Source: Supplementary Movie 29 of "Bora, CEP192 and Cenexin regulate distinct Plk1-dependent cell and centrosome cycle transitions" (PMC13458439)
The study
The authors use human hTERT-RPE1 cells, a non-transformed line, to ask how the kinase Plk1 and the proteins that activate it act at different steps of the cell and centrosome cycles. They deplete or inhibit these proteins and follow living cells.

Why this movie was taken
It belongs to a set of three (Movies 29 to 31) on S-phase entry in cells synchronised in G1 with the Cdk4/6 inhibitor palbociclib, then treated with DMSO, an Aurora A inhibitor or a Plk1 inhibitor. This is probably the DMSO control, but its full description was not available. Cells carry endogenously tagged mRuby-PCNA, whose nuclear pattern is used to tell cell-cycle phases: diffuse and low in G1, punctate at active replication forks in S. The methods also list SPY505-DNA and SiR-tubulin; which colour shows which label here is not stated. Single panel, 10 min between frames, clock in h:min from 00:00 to 06:50; whether 00:00 is the moment of release is not stated. Scale bar probably 5 µm, as given for the figure.

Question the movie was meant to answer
Does the nuclear PCNA pattern change during the recording, and if so when and in which cells?

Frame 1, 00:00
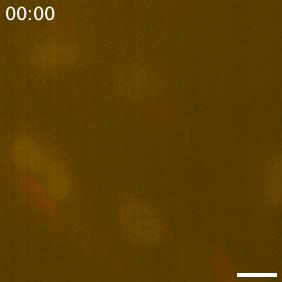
These RPE1 cells are most likely in G1, before DNA replication: about five nuclei are visible, including one cut by the field edge, and each carries only a weak, smooth signal barely above background, with no foci even in the close-up. This fits diffuse, low mRuby-PCNA, although the DNA dye may contribute to the nuclear signal, and at this contrast faint foci could be missed.

PCNA is a ring-shaped clamp that holds DNA polymerases on the template. In G1 most of it is unloaded and diffuses through the nucleoplasm; when origins fire, RFC loads it at forks, and clustered forks appear as puncta. Palbociclib blocks Cdk4/6, keeping Rb active and E2F targets, including cyclin E and PCNA itself, repressed. After washout, Rb phosphorylation should restore E2F activity and then Cdk2 activity, so nuclear PCNA should rise before foci form. The set asks whether this step needs Aurora A or Plk1; this movie is probably the untreated reference.

The nuclei already differ slightly, the elongated one at the left being brightest, perhaps from more PCNA or better focus. Elongated patches of a second signal lie beside that nucleus and elsewhere between nuclei; they may be microtubule-rich cytoplasm, but the label is unassigned. No cell is visibly in mitosis.

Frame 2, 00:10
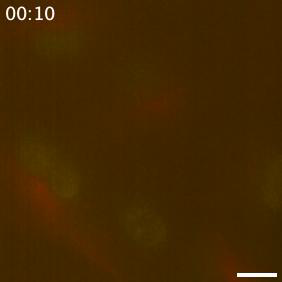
The cells have not entered S phase in these ten minutes: PCNA still appears unloaded, since every nucleus keeps a weak, smooth signal without convincing foci; the slight grain in the lower nucleus is no stronger than the noise. Cyclin-Cdk2 activity may be building in these cells, but nothing here reports it. The nuclei look dimmer, yet the whole field darkened with them, including areas without cells, so this is not evidence of PCNA loss. The left nucleus now barely outshines the lower one, which weakens my earlier suggestion that it holds more PCNA.

The second signal now extends from beside the left nucleus as a long, tapering band, with shorter patches near other nuclei. This shape favours microtubule-rich cytoplasm of elongated interphase cells, probably labelled by SiR-tubulin. Its greater clarity could reflect continuing dye uptake or simply the lower background. Small nuclear shifts in different directions suggest that some cells are moving.

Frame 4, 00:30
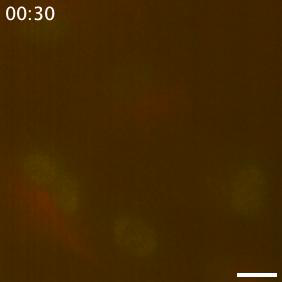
The cells are still in a G1-like state but are clearly migrating: the nucleus that was cut by the field edge has moved inward steadily over 20 minutes and is now whole, while the uppermost nucleus moves out of view and the lower one moves another way. These differing directions rule out simple stage drift, so the earlier hint of motility holds. A Cdk4/6 block, if recently lifted, would not be expected to stop actomyosin and microtubules from driving migration.

PCNA remains weak and diffuse in the newly exposed nucleus, without convincing foci, so there is no sign of clamp loading at forks.

The elongated nucleus on the left has a waist between two lobes, seen in all three frames since 00:10, with the probable microtubule-rich region along its concave side. Microtubules around a centrosome could press into the nuclear envelope there, although two touching nuclei could look the same.

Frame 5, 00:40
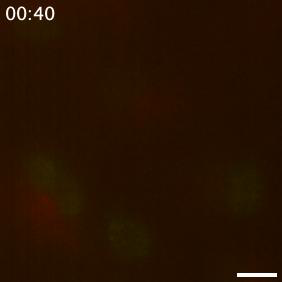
The cells still show no sign of S-phase entry. PCNA stays weak and diffuse in all the nuclei, and the few brighter grains in the lower nucleus are no stronger than noise, so they are not evidence of clamps gathering at replication forks. The field darkened everywhere, so the dimmer nuclei do not indicate PCNA loss.

Migration continues: the right-hand and lower nuclei have both shifted left, while the notched nucleus has stayed almost in place.

The presumed tubulin signal beside that nucleus is now densest in the notch, and its long tail has faded. The cell may be gathering microtubules around a centrosome there, or the thin tail may simply have dropped out of focus or below detection. The two nuclear lobes keep their arrangement, so one indented nucleus and two touching nuclei both remain possible.

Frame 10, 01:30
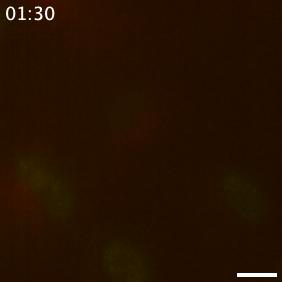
The lower cell is probably beginning to accumulate PCNA. Of the two signals that overlap in its nucleus, the one most likely to be mRuby-PCNA roughly doubles between 00:40 and 01:30, while the other does not rise, which a sharper focus would not produce; the right-hand nucleus shows no such gain. The rise is small and no convincing foci appear, so it fits E2F-driven synthesis but gives no evidence of clamps loaded at forks. A brighter grain at the upper tip of the left nucleus is too faint and isolated to indicate loading.

The cytoskeleton is moving and probably reshaping the nuclei. The notch of the left nucleus becomes shallower by 01:30, though its two lobes can still be told apart. This fits partial relaxation as the presumed tubulin signal on the concave side fades, although a focus change or two overlapping nuclei could look the same. The right-hand nucleus gradually becomes longer and tilted, through deformation or rotation.

The lower nucleus travels steadily to the field edge. The very faint central nucleus shifts the same way with its presumed tubulin patch alongside, as expected if both belong to one migrating cell.

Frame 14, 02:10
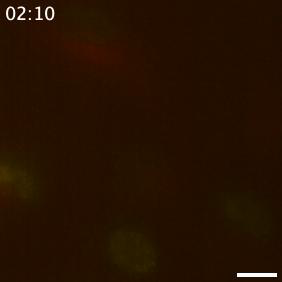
PCNA is building up in some cells but not in others, still without foci. In the lower nucleus the presumed PCNA signal has reached about three times its 00:40 level, and the left nucleus is brightening too, over its own outline and beyond the adjacent tubulin-like patch, although that neighbour adds uncertainty. The right-hand nucleus stays at its low level, so this is not a change in illumination. In other work on RPE1 cells, endogenous mRuby-PCNA rises close to S-phase onset (PMC5464964), so these two cells may be approaching or crossing G1/S. The specks near the rim of the lower nucleus do not persist, so they are not yet evidence of clamps at forks.

A cell enters from the top with its presumed microtubule-rich region ahead of a faint nucleus. The central nucleus also travels with this signal toward its leading side as it moves downward, while the left nucleus shifts partly out of the field. This arrangement fits a centrosomal array placed ahead of the nucleus, where dynein could help pull it forward, although no centrosome is resolved.

The lower nucleus has reversed and is fully back in view, so its earlier travel to the edge was not persistent. The right-hand nucleus narrows briefly, then broadens, probably through deformation or rotation.

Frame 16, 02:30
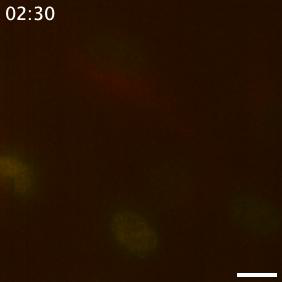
PCNA accumulation continues in the lower and left cells: within 20 minutes the presumed PCNA signal climbs further in both nuclei, reaching about four times its 00:40 level in the lower one, while the right-hand and the newly entered nucleus stay almost without it. It is still diffuse, so the clamp pool is growing but loading at forks is not resolved; very small early foci could be hidden at this resolution. The cells therefore no longer look alike, and only some resemble G1 cells with low PCNA.

The cell that entered from the top moves steadily, its nucleus covering most of its own length in 20 minutes. The presumed tubulin signal keeps pace along the nucleus's leading flank and stretches into a long, thin process toward the direction of travel. This strengthens the idea of a polarised microtubule array coupled to the nucleus, though actomyosin could also push the nucleus from behind.

The central nucleus moves toward the right-hand one, with a small tubulin-like patch ahead of it at 02:20 that then becomes hard to see. The lower nucleus moves further inward, mostly in the last ten minutes. The left nucleus remains at the edge and curves around its concave side, so its notch has not relaxed for good.

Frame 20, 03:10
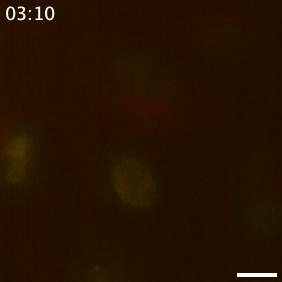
The lower cell, now near the centre, keeps raising its PCNA and is probably at or near S-phase entry: the presumed PCNA signal is roughly six times its 00:40 level by 03:10, while the other nuclear signal has not increased, so sharper focus does not explain the gain. The pattern is finely grained, without distinct foci. Many small early-S foci could look like this at such resolution, but a rising unloaded pool would too. The left nucleus is also PCNA-rich, though blurred and without foci, whereas the right-hand and top nuclei remain low.

This lower nucleus moves about one of its own lengths, quickly at first and then almost stopping, as its outline becomes rounder. That fits a burst of actomyosin- or microtubule-driven translocation followed by relaxation, with no tubulin-like signal visible to separate the two.

The cell above keeps its presumed microtubule array on the leading flank, but the long process shortens to a compact patch, through retraction or loss of focus. The left nucleus returns from the edge and straightens, while the faint central nucleus approaches the right-hand one. A faint nucleus appears at the upper right from 02:50, and another enters from below with a few specks from 03:00, too incomplete to stage.

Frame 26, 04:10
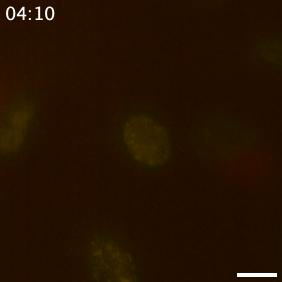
At least one cell is now most likely in S phase: the nucleus entering from below shows distinct, unevenly clustered foci that recur in every frame from about 03:40, as expected when PCNA clamps are loaded at groups of active forks. Other nuclei look smoother in the same frames, so noise is a poor explanation. Because this cell arrived from outside the field, its onset was not seen; its specks at 03:00 and 03:10 may have been an early glimpse of this pattern.

The former lower nucleus, called the central one from here on, becomes more finely speckled, especially near its rim, from about 03:50, while its PCNA rises further. This could be early-S fork clusters. The specks are weak and grow only in step with overall brightness, so they do not yet prove clamp loading by themselves.

The central nucleus drifts sideways until 03:30, then turns upward at a similar speed. The faint cell passes in front of it, closest at about 03:50, and keeps its course with its presumed microtubule array still leading. No change in speed marks the encounter, so contact guidance is only a guess.

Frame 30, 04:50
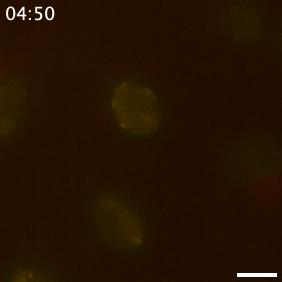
The lower cell, the one that entered from below, is probably finishing DNA replication. Its many foci are sharpest at 04:20, become fewer and more peripheral at 04:30, and are mostly gone by 04:50. A large cluster at the trailing pole already stands out at 04:20, is brightest at 04:30, and has shrunk to a weak spot by 04:50. Through this the rest of the nucleus stays about as bright, as expected if clamps are released into the nucleoplasm and PCNA is not lost. In other cells, late-S foci are few and large and often peripheral before the last one resolves in G2 (PMC3447815). The cluster could be such a domain, perhaps the inactive X, though an aggregate or centrosomal signal is possible. The nucleus also blurs, so defocus may hide remaining foci. If this is late S, the cell ran ahead of its neighbours, and its diffuse PCNA now would not mean G1.

The central nucleus, still migrating steadily, enlarges by roughly 15%, keeps its speckles and gains brighter patches along its rim. Their persistence strengthens the case for S phase, with the patches clearest at 04:50.

A smooth nucleus, low in PCNA, enters at upper right, and another with bright specks appears at lower left, too incomplete to stage.

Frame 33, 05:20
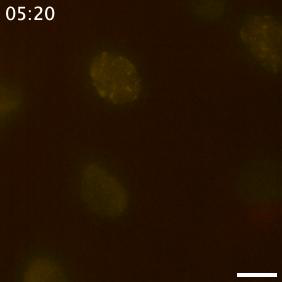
The central cell is now most likely in S phase: its PCNA gathers into brighter clusters along the nuclear rim and inside the nucleus. They grow clearer through 05:20 as the cell migrates toward the upper left, and total nuclear PCNA keeps rising. This nucleus was low in PCNA and smooth earlier, so it gives the best view so far of PCNA build-up followed by clamps being loaded at clustered forks. In other cells, a rim-rich pattern follows the fine early-S one as peripheral chromatin replicates, so it may be nearing mid-S. Sharper focus could still add to the contrast.

A second nucleus with many specks enters from the right edge from 05:00, so it is probably replicating too. The smooth one nearby leaves at the top.

The lower cell loses its polar spot by 05:00 and stays smooth for 20 minutes while migrating. It keeps several times more PCNA than the faint, G1-like nuclei in the same frames, which fits clamps unloaded in G2 and not a return to G1, though its blur leaves defocus possible. The lower-left nucleus also loses its specks within ten minutes as more of it enters, blurred, so it cannot be staged.

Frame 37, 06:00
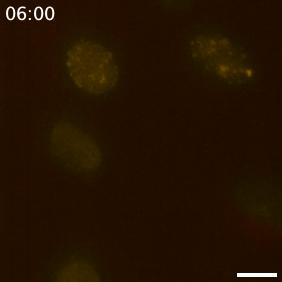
The cell that entered from the right is most likely moving into mid-to-late S phase. Its PCNA, finely speckled at 05:20, gathers from 05:30 into a row of larger clusters along one side of the nucleus, and the pole that comes into view by 05:40 carries a compact spot that brightens through 05:50 and stays. Fewer, larger foci are expected when early forks finish and clamps concentrate on late-replicating heterochromatin. The spot resembles the lower cell's polar spot at 04:50, which strengthens a late-replicating domain such as the inactive X, though an aggregate remains possible.

The central cell keeps its bright rim and internal clusters through 05:50, so it is still replicating. At 06:00 its foci look finer and more even, but one frame cannot separate fork redistribution from a focus change.

The lower cell migrates along behind it, smooth for a full hour now. That supports G2 after PCNA unloading, although its blur persists. The cells are therefore poorly synchronised here.

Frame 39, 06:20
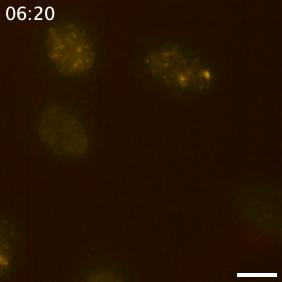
The cell on the right is probably progressing through mid-to-late S phase: the row of PCNA clusters along one side of its nucleus resolves into two compact domains, and the one at the trailing pole brightens through 06:20. This spot has now lasted about 40 minutes while the nucleus migrated left, as expected of a chromatin domain replicating as a block, although an aggregate remains possible. Small foci persist at the leading end, so replication is not confined to these two domains.

The central cell still looks finely speckled at 06:10, then shows fewer, brighter clusters throughout its nucleus at 06:20. Forks may be concentrating in later-replicating chromatin, but its neighbour sharpens in the same frame, so focus probably contributes.

The lower cell follows it and stays smooth even then, with a clearer outline, which weakens defocus as the explanation and favours unloaded PCNA, probably in G2. Another nucleus, entering at the lower left with a bright cluster and specks, is probably replicating too.

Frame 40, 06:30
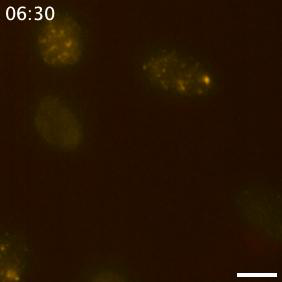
The central cell is probably moving from early into mid S phase, with its active forks gathering into fewer, larger chromatin domains. The clusters that appeared at 06:20 persist and become coarser, and one now looks curved, like a crescent. The right-hand cell does not sharpen over these ten minutes, which weakens my suggestion that focus explained much of the change. In other cells, PCNA forms arcs or rings around nucleoli or heterochromatin blocks as these replicate; which of these this is cannot be told here.

The right-hand cell keeps its polar spot, now about 50 minutes old, and small foci at its leading end, so it is still in S phase.

The lower cell travels up and left along with the central one, still smooth, as expected if its PCNA remains unloaded. More of the lower-left nucleus enters, showing a large cluster and separate foci on a dim interior, which strengthens the case for mid-to-late S. The faint nucleus at lower right shows a few weak specks near its rim, too slight to call replication.

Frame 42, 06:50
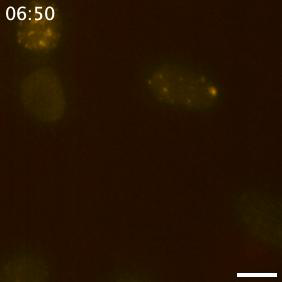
The right-hand cell is probably finishing DNA replication. Most of its PCNA foci disappear over 20 minutes, including the large cluster along its side, and the interior becomes smooth while a few small foci and the polar spot remain. Those foci are still sharp, so defocus is a poor explanation. More likely, forks are terminating and clamps are being unloaded into the nucleoplasm. The spot, now about 70 minutes old, brightened until 06:40, about fivefold since it appeared, and then lost about a third of its brightness by 06:50 while the other foci were already vanishing. That is expected of one of the last domains to replicate. The same order, with a polar cluster peaking as other foci fade, was seen in the lower cell at 04:20 to 04:50, which strengthens the late-S reading there. That cell has stayed smooth and PCNA-rich for nearly two hours without visible mitosis, consistent with G2.

The central cell keeps coarse clusters as it leaves, so it is still replicating; its crescent becomes a compact patch, weakening the arc interpretation. The lower-left nucleus loses its foci but blurs, so S-phase exit is uncertain. The faint lower-right nucleus stays low in PCNA and shows no convincing foci. Cells therefore end at different phases, with the central one giving the best view of S-phase entry.

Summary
PCNA is a sliding clamp that RFC loads onto DNA at replication forks, so it is diffuse in G1 and G2 and forms foci in S phase. When palbociclib is removed, Cdk4/6 should inactivate Rb and allow E2F and Cdk2 to trigger PCNA synthesis and origin firing; the movie reports only PCNA.

At 00:40 the nuclei carried little diffuse PCNA, consistent with G1. One cell, first low in the field and later central, then accumulated PCNA steadily, roughly sixfold by 03:10, while the right-hand neighbour stayed low. It became speckled from about 03:50, had rim clusters by 04:50, clear foci by 05:20 and coarser clusters by 06:20, probably passing from early into mid S. The left cell also became PCNA-rich by 02:30 but stayed blurred, without foci. A cell entering from below had foci from about 03:40 and was smooth but still PCNA-rich from 05:00, probably in G2. A third, from the right, was replicating from 05:00 and lost most foci by 06:50, probably finishing S phase. The cells kept migrating, often with a presumed microtubule-rich region on the nucleus's leading flank. No mitosis was visible.

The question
Yes, nuclear PCNA changes in both level and pattern, but the movie answers the question only partly. The central cell gives the best view of S-phase entry: its PCNA rises from about 01:00, most clearly by 02:30, speckles appear from about 03:50, and foci are convincing from 04:50 to 05:20. In other RPE1 work the rise in mRuby-PCNA itself marks S-phase onset (PMC5464964), so entry may precede the visible foci; its time is uncertain by two hours or more. The lower and right-hand cells show the opposite change, losing foci at 04:20–05:00 and 06:30–06:50, but entered the field already replicating or nearly so. Faint nuclei, including the right-hand one of the early frames and the lower-right one at the end, showed neither a clear rise nor convincing foci while in view. Few cells stay in view, the second nuclear signal is unassigned though probably the DNA dye, and neither the treatment nor release time is confirmed. The companion movies' clocks start at 03:00, so the clock probably counts from a shared event, not from each recording's start. One movie cannot show whether Aurora A or Plk1 matters.

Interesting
1. PCNA level rose well before foci were visible in the central cell. The second nuclear signal did not rise with it, so focus is a poor explanation. Either E2F-driven synthesis precedes origin firing, or early foci are too small to resolve here. I am fairly confident of the rise, not of which explanation holds. EdU pulses with higher-resolution PCNA imaging and a Cdk2 reporter would separate them.

2. In the right-hand cell, one compact polar spot appeared at 05:40, brightened until 06:40 and outlasted most other foci; the lower cell had a similar polar cluster from 04:20, brightest at 04:30 and gone by 05:00. It could be a late-replicating block such as the inactive X, since RPE1 cells are female and PCNA labels their inactive X in late S (PMC3498190). Confidence is low to moderate; an aggregate or centrosomal signal is possible. EdU pulses with XIST FISH and a centrosome marker would test this.

3. Neighbours ended in apparently different phases: one probably in G2, another in mid S, and another still low in PCNA. Synchrony may have been incomplete, or cells may leave the arrest at different times. I am fairly confident of the spread, not its cause. Tracking many cells with a Cdk2 reporter through washout would separate these.

4. The left nucleus was notched beside the presumed microtubule array, with a notch that became shallower and returned. Microtubules and dynein may indent the nucleus during migration. Confidence is low, as focus, actomyosin or two overlapping nuclei could explain it. Imaging lamin and centrin in 3D, with acute dynein or myosin II inhibition, would test it.

